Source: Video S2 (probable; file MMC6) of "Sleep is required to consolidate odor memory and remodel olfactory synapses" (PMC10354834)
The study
Adult worms get three 80-min cycles in dilute butanone or control buffer, with feeding between cycles. The authors score movement and quiescence afterwards, and test odor memory and synapses 16 h later.

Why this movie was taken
It appears to document one of the treatments applied after training to disturb the animals. Most likely this is mechanical disturbance: worms on agar in a dense slurry of OP50 E. coli, with the plate shaken for 1 min in every 15 min. The alternative treatment was 2 h on plates without bacteria. The file has no descriptive caption and the text cites the videos inconsistently, so the treatment, the training group (butanone or buffer) and the timing relative to a shake are unsure. Single panel, grayscale, no fluorescent marker; a population of day-one adults is seen as dark shapes on a paler background. The printed clock runs from 00:00:00 to 00:04:15 over 86 frames, about 3 s apart. Scale bar 5 mm.

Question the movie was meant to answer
How much do the worms move or stay still under this treatment, and does this vary between animals or over time?

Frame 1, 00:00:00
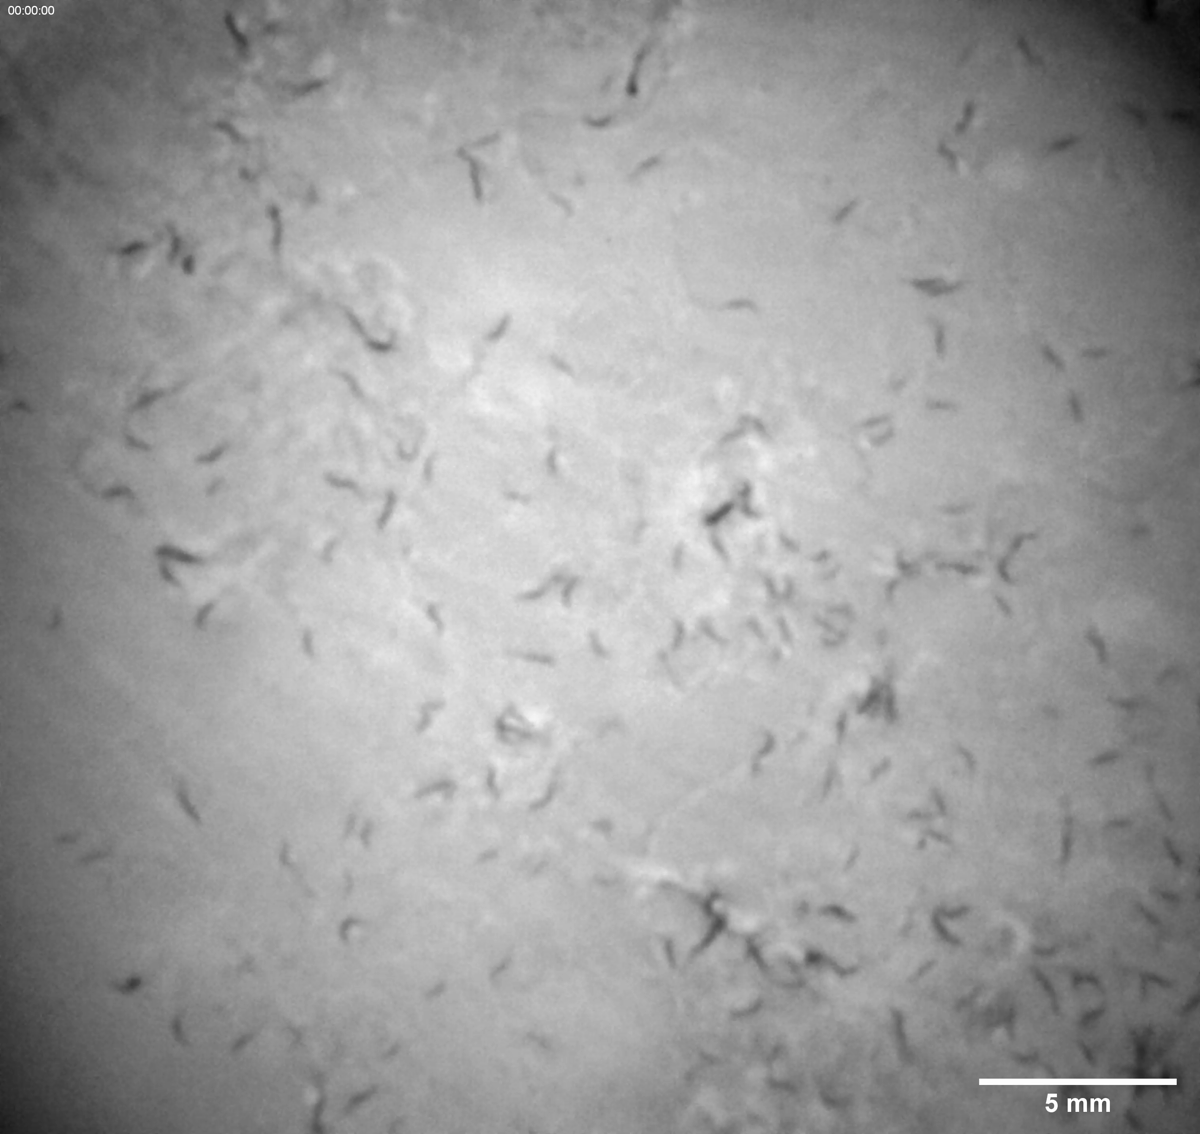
These are day-one adult *C. elegans*, about 1 mm long. Each crawls or swims by contracting its dorsal and ventral body-wall muscles in alternation, so bends travel along the body. Work elsewhere shows that the AWC neurons detect butanone, that touch neurons relay vibration to the command circuit for escape, and that sleep-promoting neurons such as RIS can halt locomotion and feeding. A sleeping worm stays arousable, so repeated shaking should interrupt quiescence during the hours when an odor memory may be stabilising. The movie asks how active the animals really are under such a disturbance; memory and synapses are tested separately.

Well over a hundred adults are spread across the plate, mostly singly, with several knots of overlapping bodies, and they crowd more densely toward one edge. Wild-type hermaphrodites usually disperse on food, so the knots may come from settling or being swept together after transfer or shaking rather than from social attraction. The uneven, cloudy surroundings would fit a bacterial slurry but do not prove it. Some worms are nearly straight and others are bent into arcs or hooks. Soft focus hides finer posture, and a single frame cannot separate a paused or sleeping worm from one caught mid-stroke; the next frames must show which bodies change shape or place.

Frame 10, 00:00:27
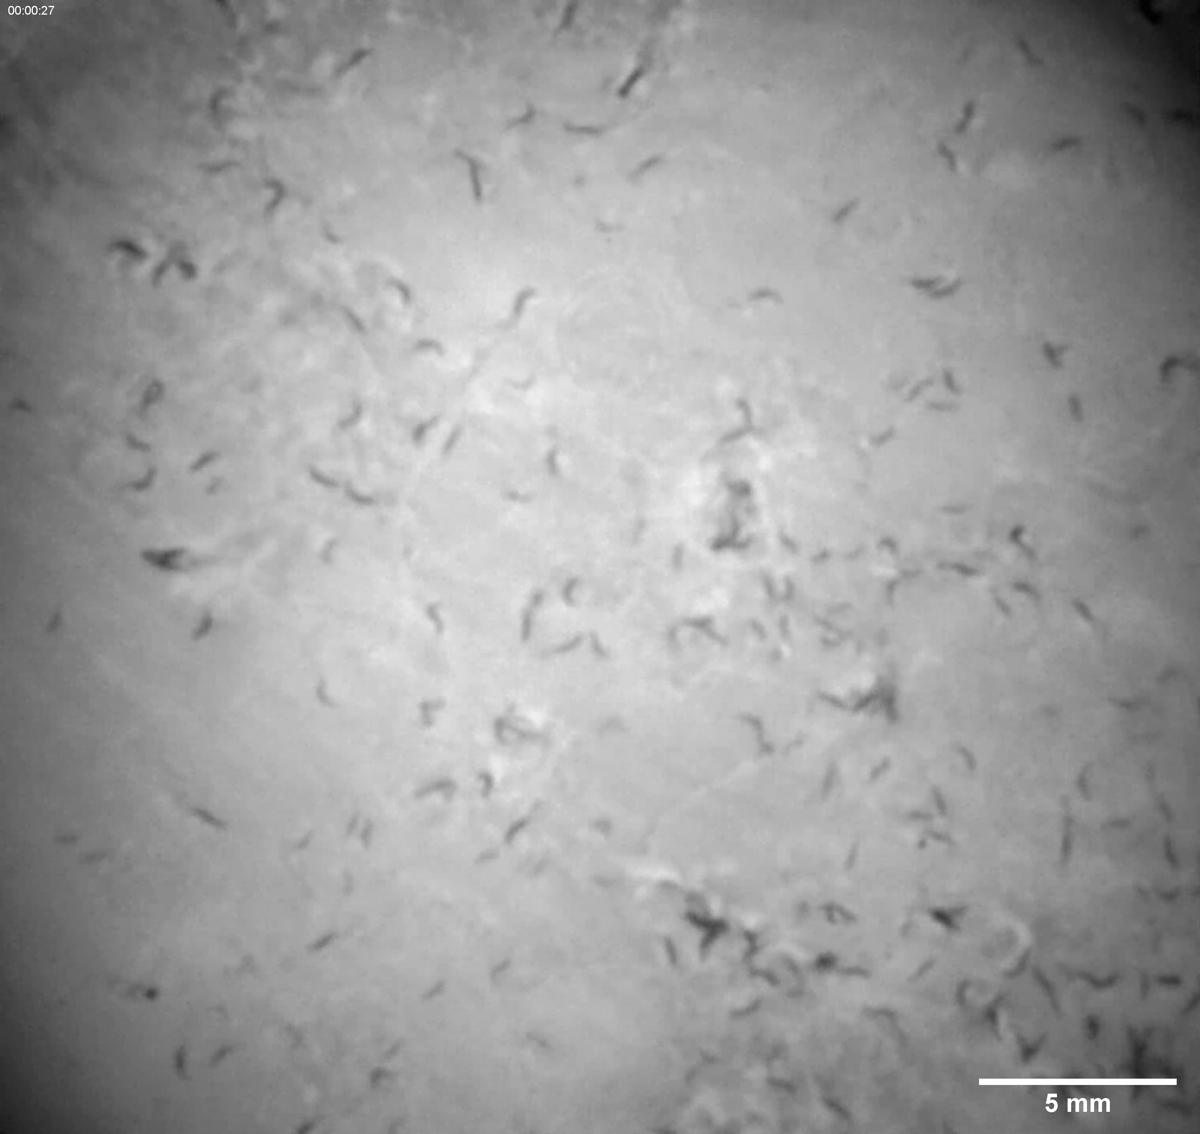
The worms split into active and still animals, and the movement is their own: unmoved neighbours keep their places, so the plate is not being visibly shaken. Left of the central knot, several adults re-bend and shift by roughly a body length in 27 s, while two overlapping worms below them draw apart. The central knot also rearranges without dispersing, its members probably pushing against one another or against thick bacteria. In the active worms, motor neurons must be driving the body-wall muscles, but sampling every 3 s is too sparse to count bends.

Close by, other worms hold almost the same place and curvature throughout. They could be asleep, briefly paused or dwelling on food; feeding is not resolved, and half a minute without a test of arousal cannot decide. Worms without food usually crawl about 0.1–0.3 mm/s, several body lengths over this interval. The short displacements therefore lean toward food or a resistive slurry, though post-training quiescence could contribute.

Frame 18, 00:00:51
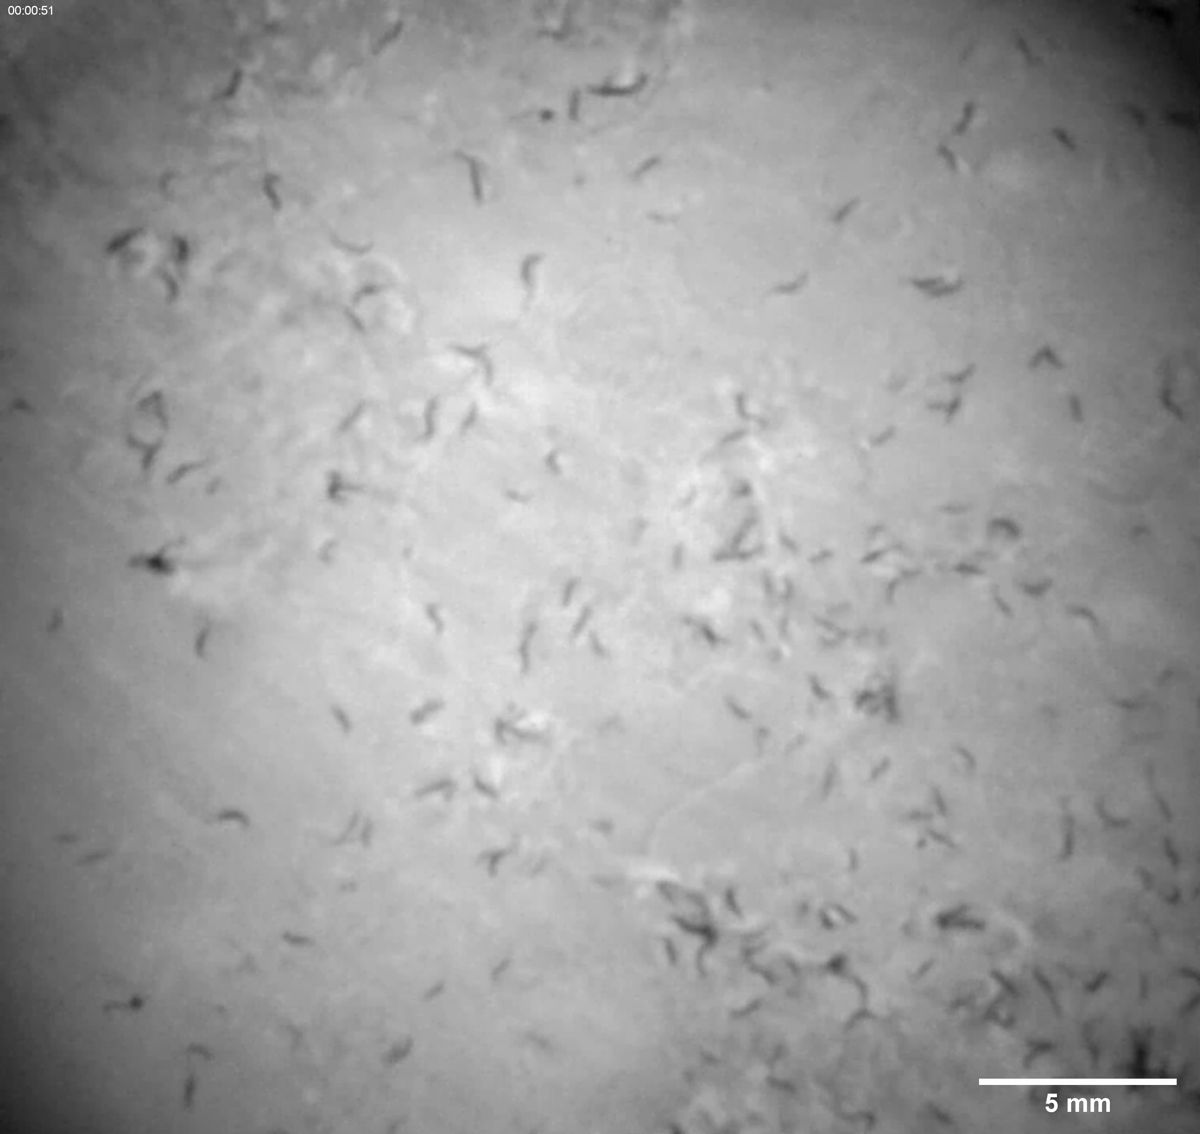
The active worms keep bending, but much of that muscle work carries them only a short way. Above and left of the central knot, one adult straightens and then hooks again while staying within about half a body length. Dwelling with brief reversals, or beating against a slurry or wet film that gives poor grip, would each look like this at 3 s sampling. Nearby worms do travel, but only about 1–1.5 mm in 24 s (roughly 0.04–0.06 mm/s), still slow for food-deprived crawling.

Contacts form and loosen as worms meet: two end-to-end adults fold into a compact pair within about 12 s and stay together, while another two creep into contact. The central knot opens but does not empty. Such brief meetings suggest chance encounters more than lasting aggregation.

Several neighbours still hold place and posture. Their stillness now outlasts many ordinary pauses, so quiescence becomes more plausible, although stationary feeding or injury remains possible.

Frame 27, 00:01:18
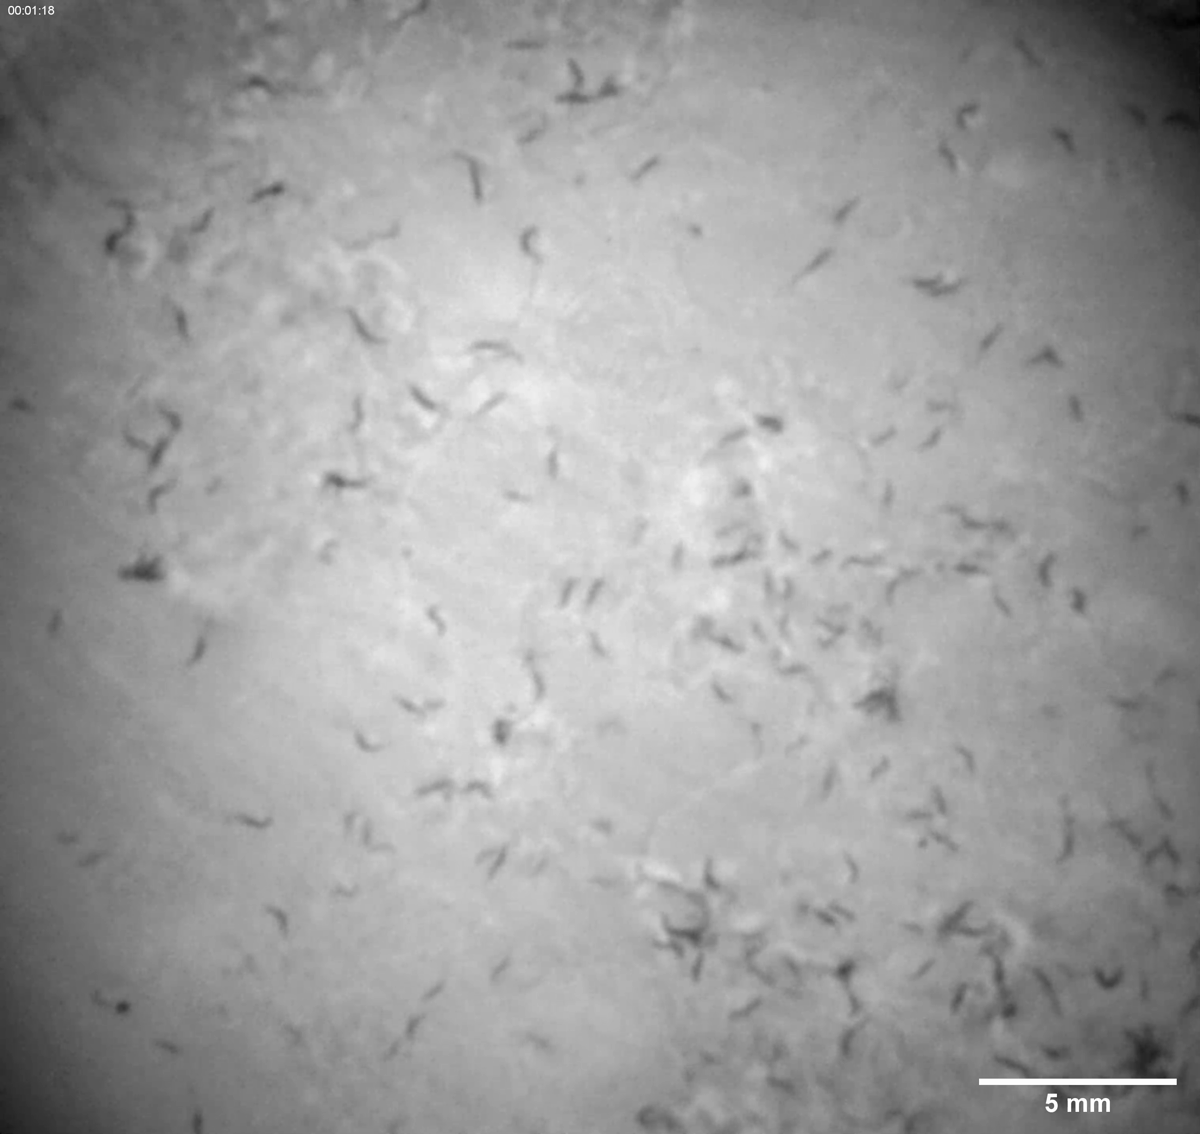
Activity stays uneven across the plate, and much of it is still bending without much travel. Left of centre, one curved adult reverses its bend while drifting about half a body length, as expected when dorsal and ventral muscles alternate. Another stays mostly extended for about 20 s, then hooks one end again without leaving its spot. A quiet spell that long in a single animal is therefore not evidence of sleep.

Worms in contact keep working around shared points: toward the left edge, a small cluster opens into a loop, closes, splays and bunches up again without dispersing. Its members are probably pushing on one another, perhaps held by fluid or thick bacteria. Travelling worms cover only about 1 mm in 27 s (near 0.04 mm/s), so progress remains slow.

Several scattered adults have kept their place and curvature since about the start, near 80 s. Quiescence is plausible, but active neighbours show only that the surroundings permit movement, not that these worms are asleep or healthy.

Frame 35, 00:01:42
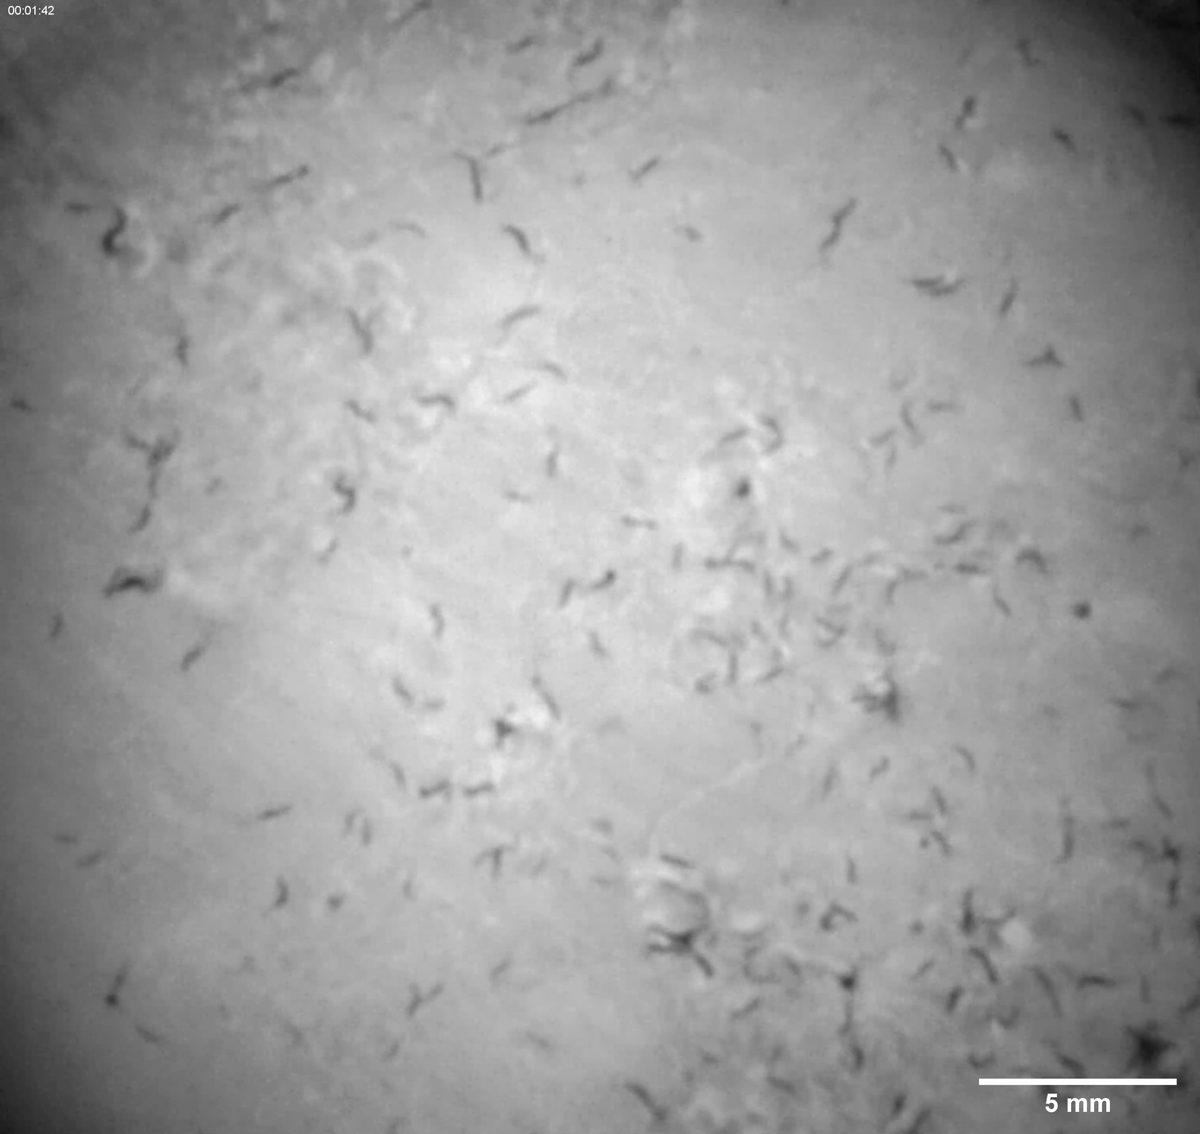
Many of the active adults are cycling their bends without turning them into travel. Left of centre, one flips repeatedly between a nearly straight and an arched posture, yet ends only about 0.3 mm away. Its motor circuit is clearly switching between muscle groups, so poor grip or frequent reversals, not lack of drive, probably limits its progress. Elsewhere an adult covers about 1 mm in 24 s, no faster than before.

Contacts stay temporary: an overlapping pair separates to about 1.5 mm, and a trio near the upper edge opens into an end-to-end pair with a third worm beside it. A few adults shorten into compact dots, which could be tight coiling or bodies tipped end-on in fluid.

Other worms keep place and curvature. One holds its hook while a neighbour comes up close to its bent end. That weakly suggests low responsiveness, but actual contact is not resolved, so it is no test of sleep.

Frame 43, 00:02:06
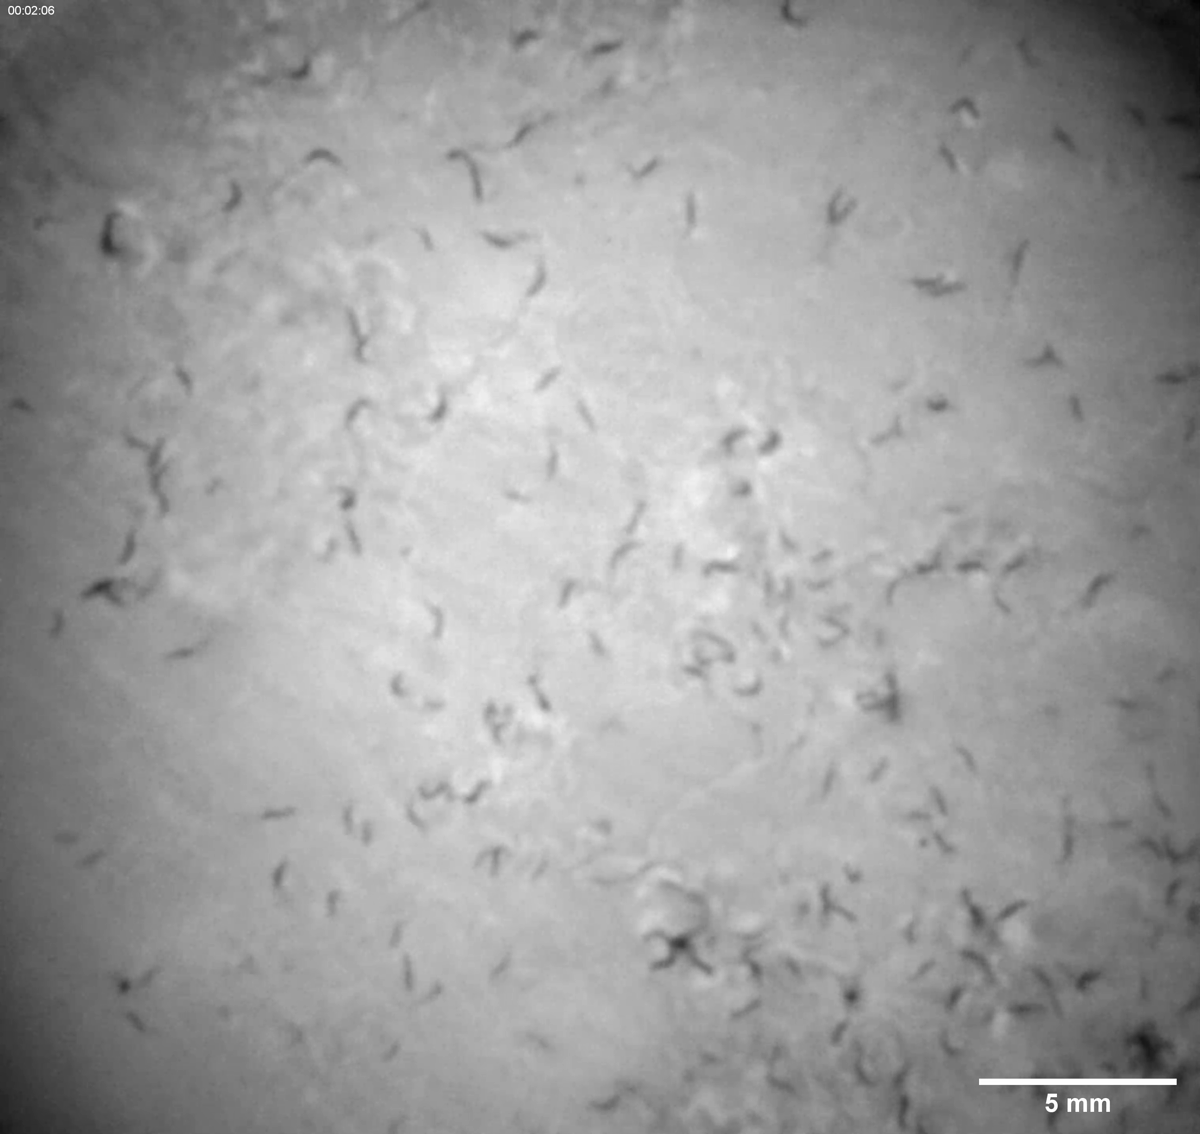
Compactness turns out to be a passing posture in live worms. An adult to the right of the crowded middle, seen as a round dot at 1:42, has lengthened 3 s later, then re-bends and ends roughly 0.7 mm away. A second dot, left of the large lower knot, also opens into an elongated body. Both must have relaxed a deep bend or tipped back into view. A deep omega-like turn fits, but 3 s sampling does not separate it from rolling end-on in fluid.

The knots keep being reworked. The central one has thinned to a few bodies, some of which close into a small loop at 2:03, while separate adults just below it link up and curl into a ring. The lower knot splays its arms around the same pale patch. The members probably push on one another, and wet film or thick bacteria may hold them there.

Just above the crowded lower edge, most of a scattered group still holds the place and posture it had at the start, 2 min ago, while one member slowly re-bends on the spot and worms nearby move. Stillness therefore differs between animals under apparently similar local conditions, but sleep, feeding in place and injury all remain possible. No plate-wide rise or fall in activity is evident.

